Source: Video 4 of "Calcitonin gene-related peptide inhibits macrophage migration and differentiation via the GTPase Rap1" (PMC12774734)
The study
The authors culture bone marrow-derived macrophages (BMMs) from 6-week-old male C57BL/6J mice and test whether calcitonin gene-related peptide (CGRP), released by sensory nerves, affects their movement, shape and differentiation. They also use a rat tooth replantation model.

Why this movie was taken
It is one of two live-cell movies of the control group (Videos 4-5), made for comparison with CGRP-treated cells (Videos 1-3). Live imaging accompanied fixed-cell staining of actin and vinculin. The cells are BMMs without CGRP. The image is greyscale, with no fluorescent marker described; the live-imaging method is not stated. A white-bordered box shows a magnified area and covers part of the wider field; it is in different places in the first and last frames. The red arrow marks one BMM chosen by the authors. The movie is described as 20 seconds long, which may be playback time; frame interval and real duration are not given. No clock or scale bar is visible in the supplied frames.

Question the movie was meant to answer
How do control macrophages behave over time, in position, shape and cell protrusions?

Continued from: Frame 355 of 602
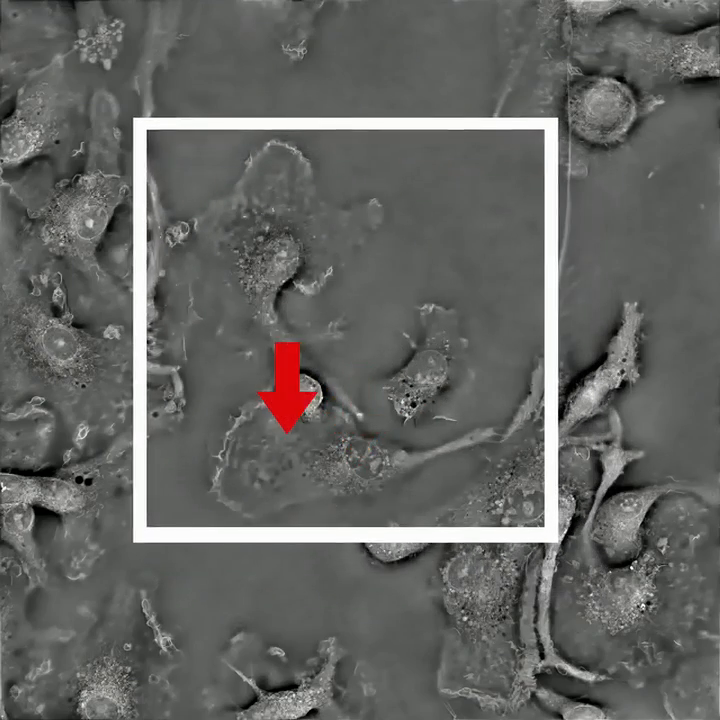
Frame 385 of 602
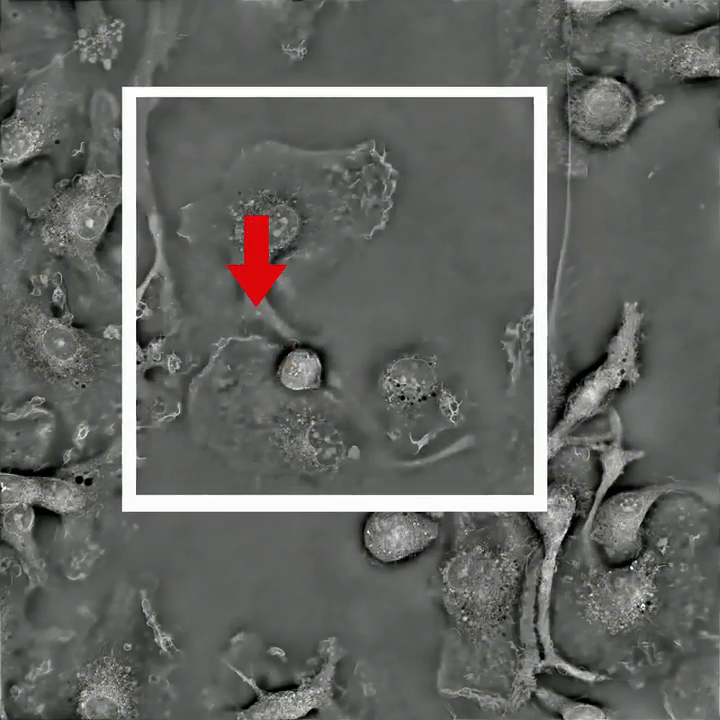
The arrowed macrophage appears to have let go of its rear again while its front keeps spreading. Its thick tail no longer visibly joins the body: a small knob sits behind the nucleus, and a gap of about half a nuclear diameter separates it from a curved band lying near the tail's old path. The nucleus has advanced by most of its diameter relative to the rounded neighbour, and the lamella has widened around that neighbour, so front protrusion and rear release may again work in cycles. The band could be a tail remnant, another cell's edge, or a tail still joined by a bridge too thin or out of focus to see. The frilled process stays apart at the margin of the view, supporting its assignment to another cell.

The broad cell has turned its polarity sideways. Its old crescent front is gone, and a wide lamella ends in folded ruffles on one flank, although its nucleus has barely moved. Its stalk now reaches the rounded cell, which remains unspread. The small vesicle-bearing cell has withdrawn its frilled protrusion; its nucleus has shifted by about a third of its diameter toward the rounded cell, and a frilled knob now stands on its other flank. All of this arrives in one jump, then holds, apart from the arrow itself, which later moves toward the broad cell's stalk.

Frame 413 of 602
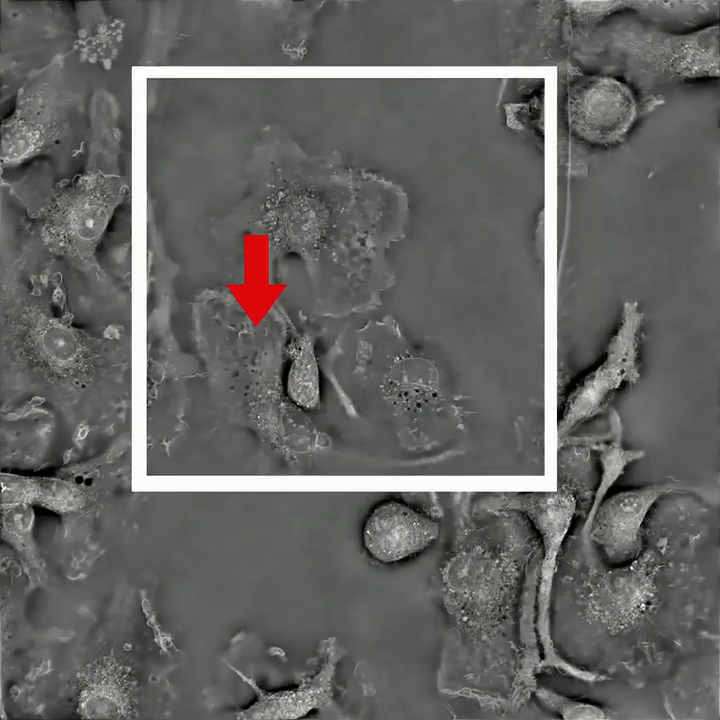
The arrowed macrophage has stretched its front forward while narrowing behind it. The lamella now reaches beyond its former crescent edge, toward the broad cell, by about one nuclear diameter, but the nucleus has moved only about half that. Granules and small dark vesicles string out from the nucleus into the lamella, so protrusion is probably outrunning the body and drawing the cytoplasm along.

The rounded neighbour has elongated into a drop with a frilled tip drawn toward a narrow process. This suggests renewed adhesion and argues against irreversible injury. The small vesicle-bearing cell has spread a broad lamella around a nearly stationary nucleus, so it is reshaping without travelling.

The broad cell has lost its folded ruffles and fanned out toward these cells. Its thick stalk is no longer distinct, but a narrow process still reaches the drop's tip and a thin strand continues on its far side, so the stalk may have thinned rather than gone. Dark vesicles now lie near the former ruffles, as macropinocytosis would leave, though refocusing could also reveal them. All of this arrives in one jump, then holds.

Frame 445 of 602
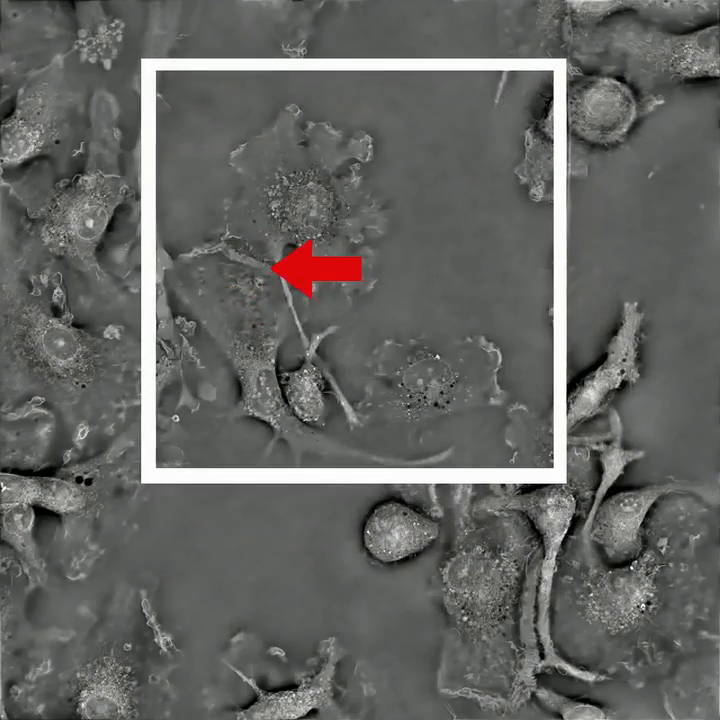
The arrowed macrophage has become a taut, triangular crawler: its body has caught up with the front that earlier outran it. Its nucleus, previously behind the rounded neighbour, now lies beside it, roughly a nuclear diameter farther along, and the front has gained a similar distance. That front ends in a thick, angular ridge, probably folded actin-rich ruffle. Straight or inward-bowed flanks converge on the narrow rear, as actomyosin tension between anchored corners would produce. Faint, splayed fibres there seem to run into the curved band, favouring a tail remnant over another cell's edge.

The broad cell has reversed, withdrawing the fan that faced these cells and extending a ruffled lobe away, its nucleus nearly stationary. Contact inhibition of locomotion could explain this, but coincidence is possible. The rounded neighbour now joins the long strand by a forked process, strengthening the re-adhesion reading. The small vesicle-bearing cell has redistributed its lamella sideways. All of this arrives in one jump, then holds, so cause and order remain unresolved.

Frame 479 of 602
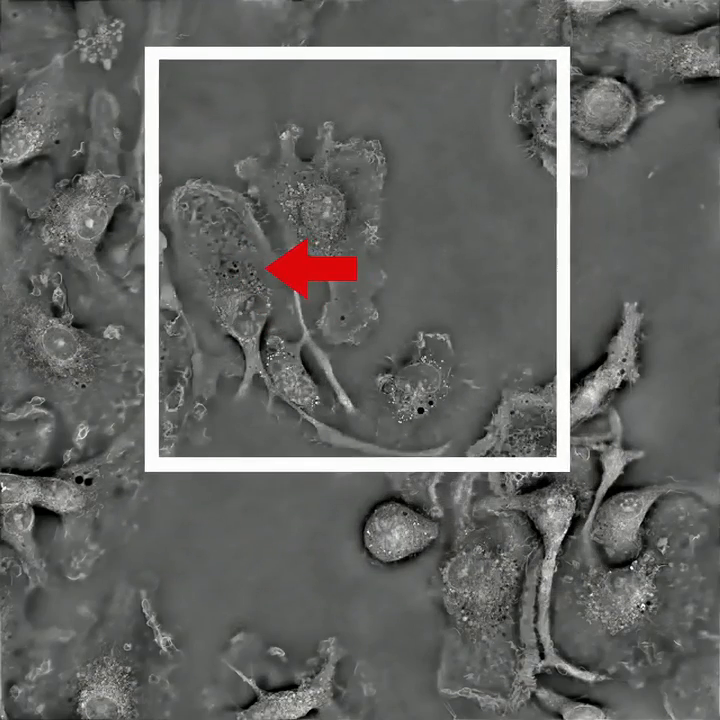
The arrowed macrophage has completed another advance: its nucleus has moved about two nuclear diameters past the rounded neighbour while its front gained roughly one, so myosin has probably hauled the body up behind the lamella. The angular front is now a smooth, ridged crescent, and the triangle has become a long tongue on a short, forked tail, with several larger, dark vesicles ahead of the nucleus, perhaps macropinosomes taken in by ruffling.

The curved band has stayed behind and now runs up along the rounded neighbour's flank, where one prong of the arrowed cell's tail ends close beside it. It could therefore still be this cell's tail or be a process of the neighbour. The neighbour has stretched into a spindle, continuing its re-spreading.

The broad cell has drawn its outward lobe into knob-tipped stalks and extended a ruffled lobe the opposite way. The small vesicle-bearing cell has retracted its lamella and shows fewer, larger dark bodies, consistent with fusion. All of this arrives in one jump, then holds.

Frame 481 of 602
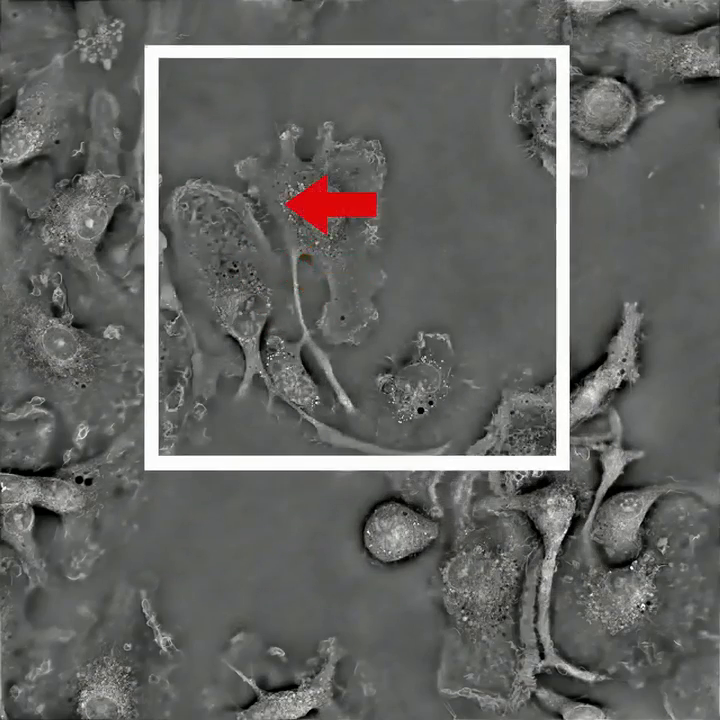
The macrophages do not visibly change over this interval. The arrowed cell keeps its ridged front, its forked tail and the dark vesicles ahead of its nucleus, and the re-spreading neighbour and the small vesicle-bearing cell also stay put. Only the arrow has moved, so this is probably the same acquired time point and says nothing about pausing.

The arrow's shift exposes the upper part of the long strand beside the re-spreading neighbour. It rises past the neighbour's forked process, thins, and meets the broad cell's margin just below its granular nuclear region. It is therefore probably a tether of the broad cell, the thinned continuation of its earlier stalk, drawn out as that cell's body moved while distant adhesions held, although a separate thin cell passing underneath could look the same. If so, the broad cell's reversals may have happened while it was still anchored on this side.

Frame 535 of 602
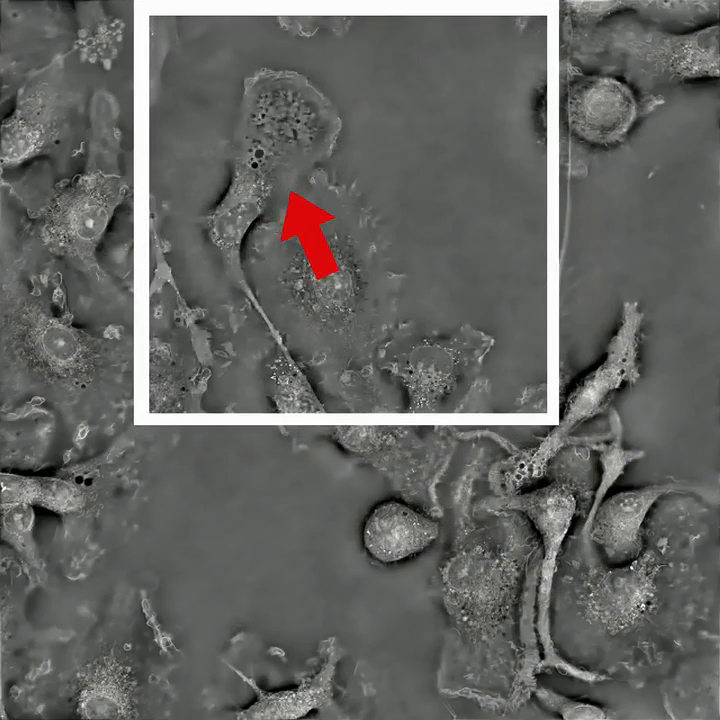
The arrowed macrophage keeps crawling and swings its front toward open, cell-free ground past the broad cell. In two jumps its front gains nearly three nuclear diameters while its nucleus moves just under two away from the re-spreading neighbour, so protrusion again outruns the body. The front first opens into a rounded, ruffled disc, then becomes a ridged crescent packed with dark vesicles. Several larger round ones sit between it and the nucleus, as macropinosome uptake and fusion would produce, though focus could contribute.

Its short tail has been drawn into a long, taut strand, so rear release again lags behind the front. That strand continues into the curved band beside the neighbour, which favours the band as this cell's own tail.

The broad cell has flattened into a thin, spike-edged sheet, its nucleus moving more than a diameter toward the re-spreading neighbour and the small vesicle-bearing cell. Its strand persists through the first jump and disappears in the second, probably reabsorbed as the sheet spread along an anchored tether. The small vesicle-bearing cell has extended a pointed, frilled lamella toward open ground.

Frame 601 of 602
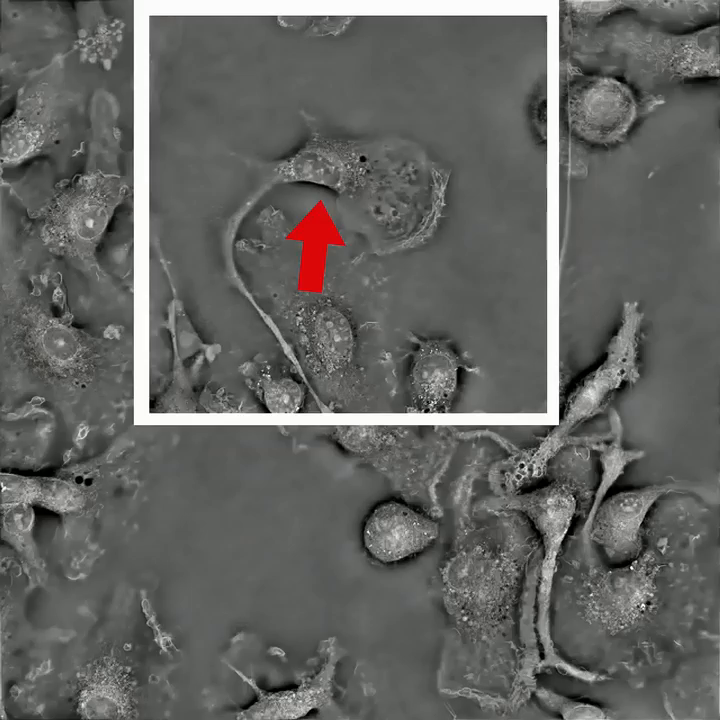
The arrowed macrophage has turned by roughly a right angle without losing its polarity. First ruffles gather on one flank of its front, then the whole lamella swings that way and the nucleus follows by about two nuclear diameters. Shifting actin assembly sideways along an existing front would steer the cell like this. The new crescent is ridged and spiky, with irregular dark vesicles behind it and one larger one beside the nucleus, perhaps macropinosomes being sorted and fused.

Its tail remains anchored and now curves around the turn. A freely hanging tether under tension would run straight, so the tail is probably attached along its length or held against the broad cell.

The small vesicle-bearing cell has withdrawn its pointed lamella and compacted, leaving fine spikes; its vesicle-rich end meets the edge of the view, so loss of its dark bodies cannot be judged. The changes come in two jumps, then hold. Without CGRP, this selected macrophage thus ends the movie still polarized and steering, after repeated reshaping and rear release, but real speeds cannot be recovered.

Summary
Macrophages crawl by coupling actin-driven protrusion and new adhesion at the front to myosin contraction and rear release; here those mechanisms are inferred from shape. The arrowed control macrophage begins broadly spread (frame 1), retracts its lamella (37), then polarizes and travels about three nuclear diameters in two steps while drawing out an anchored tail (91-93). It then slows to less than half a diameter per step (127-267), releasing its rear (189) and spreading in place (233-267). Ruffling on one flank precedes renewed crawling that way (267-355). It seems to release its rear again (385), although the band left behind later joins its tail, so that release may be only apparent. It pushes its front ahead and brings its body forward (413-479), moves past the broad cell toward open ground (535) and turns roughly a right angle with its tail still anchored (601). Neighbours change out of step: one probably divides (127-153), the presumed daughters re-spread unevenly and one rounds again (355), a small vesicle-bearing cell repeatedly reshapes with little travel, and the broad cell repeatedly redirects its lamella. The movie holds 20 images joined by 19 jumps, so frame numbers give order, not duration.

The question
Partly answered. Control macrophages do not sit still: they alternate between spreading in place and polarized crawling, replace lamellae and ruffles, and trail tails that are drawn out and sometimes released. Frames 1, 37 and 91 show loss of spreading and onset of travel; 127-267 show mostly reshaping; 297-355, 445-479, 535 and 601 show polarized movement. If the field does not drift, the arrowed nucleus follows a path of about 18 nuclear diameters but ends about six from its start, so it wanders more than it heads anywhere. Speed cannot be measured without an interval or scale. The cell was chosen by the authors and its identity across jumps is inferred. The surrounding field is one still, matching frames 93-121, so only cells in the box show behaviour over time. This movie alone cannot show what CGRP changes; in the paper's three CGRP movies (Videos 1-3) the arrowed macrophages stay broadly spread and travel little, but each is also a single chosen cell.

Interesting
Flank ruffling precedes both redirections of the arrowed macrophage (267-331 and 535-601). Local actin assembly may steer the cell before its body follows. Confidence is moderate, from one cell; imaging an actin reporter and a Rac activity sensor at short intervals, with local photoactivation of Rac, would test it.

Dark vesicles gather behind ruffled edges, in the arrowed cell (479-601) and the broad cell (413). They could be macropinosomes, which form from ruffles of several shapes [PMC8355319], linking crawling to fluid uptake. Confidence is low to moderate, because lipid or refocusing could look similar; fluorescent dextran uptake, a lipid dye and amiloride-type inhibition would distinguish these.

The presumed daughters re-spread unequally: the larger frills first (189) while the smaller stays a smooth sphere (233), and one later becomes spherical (355) before elongating again (413-479). Adhesion may recover unevenly after division, or a crawling neighbour may disturb it. Confidence is fairly high for division, low for the cause; a nuclear marker, a vinculin reporter, and comparison of isolated with crowded daughters would help.

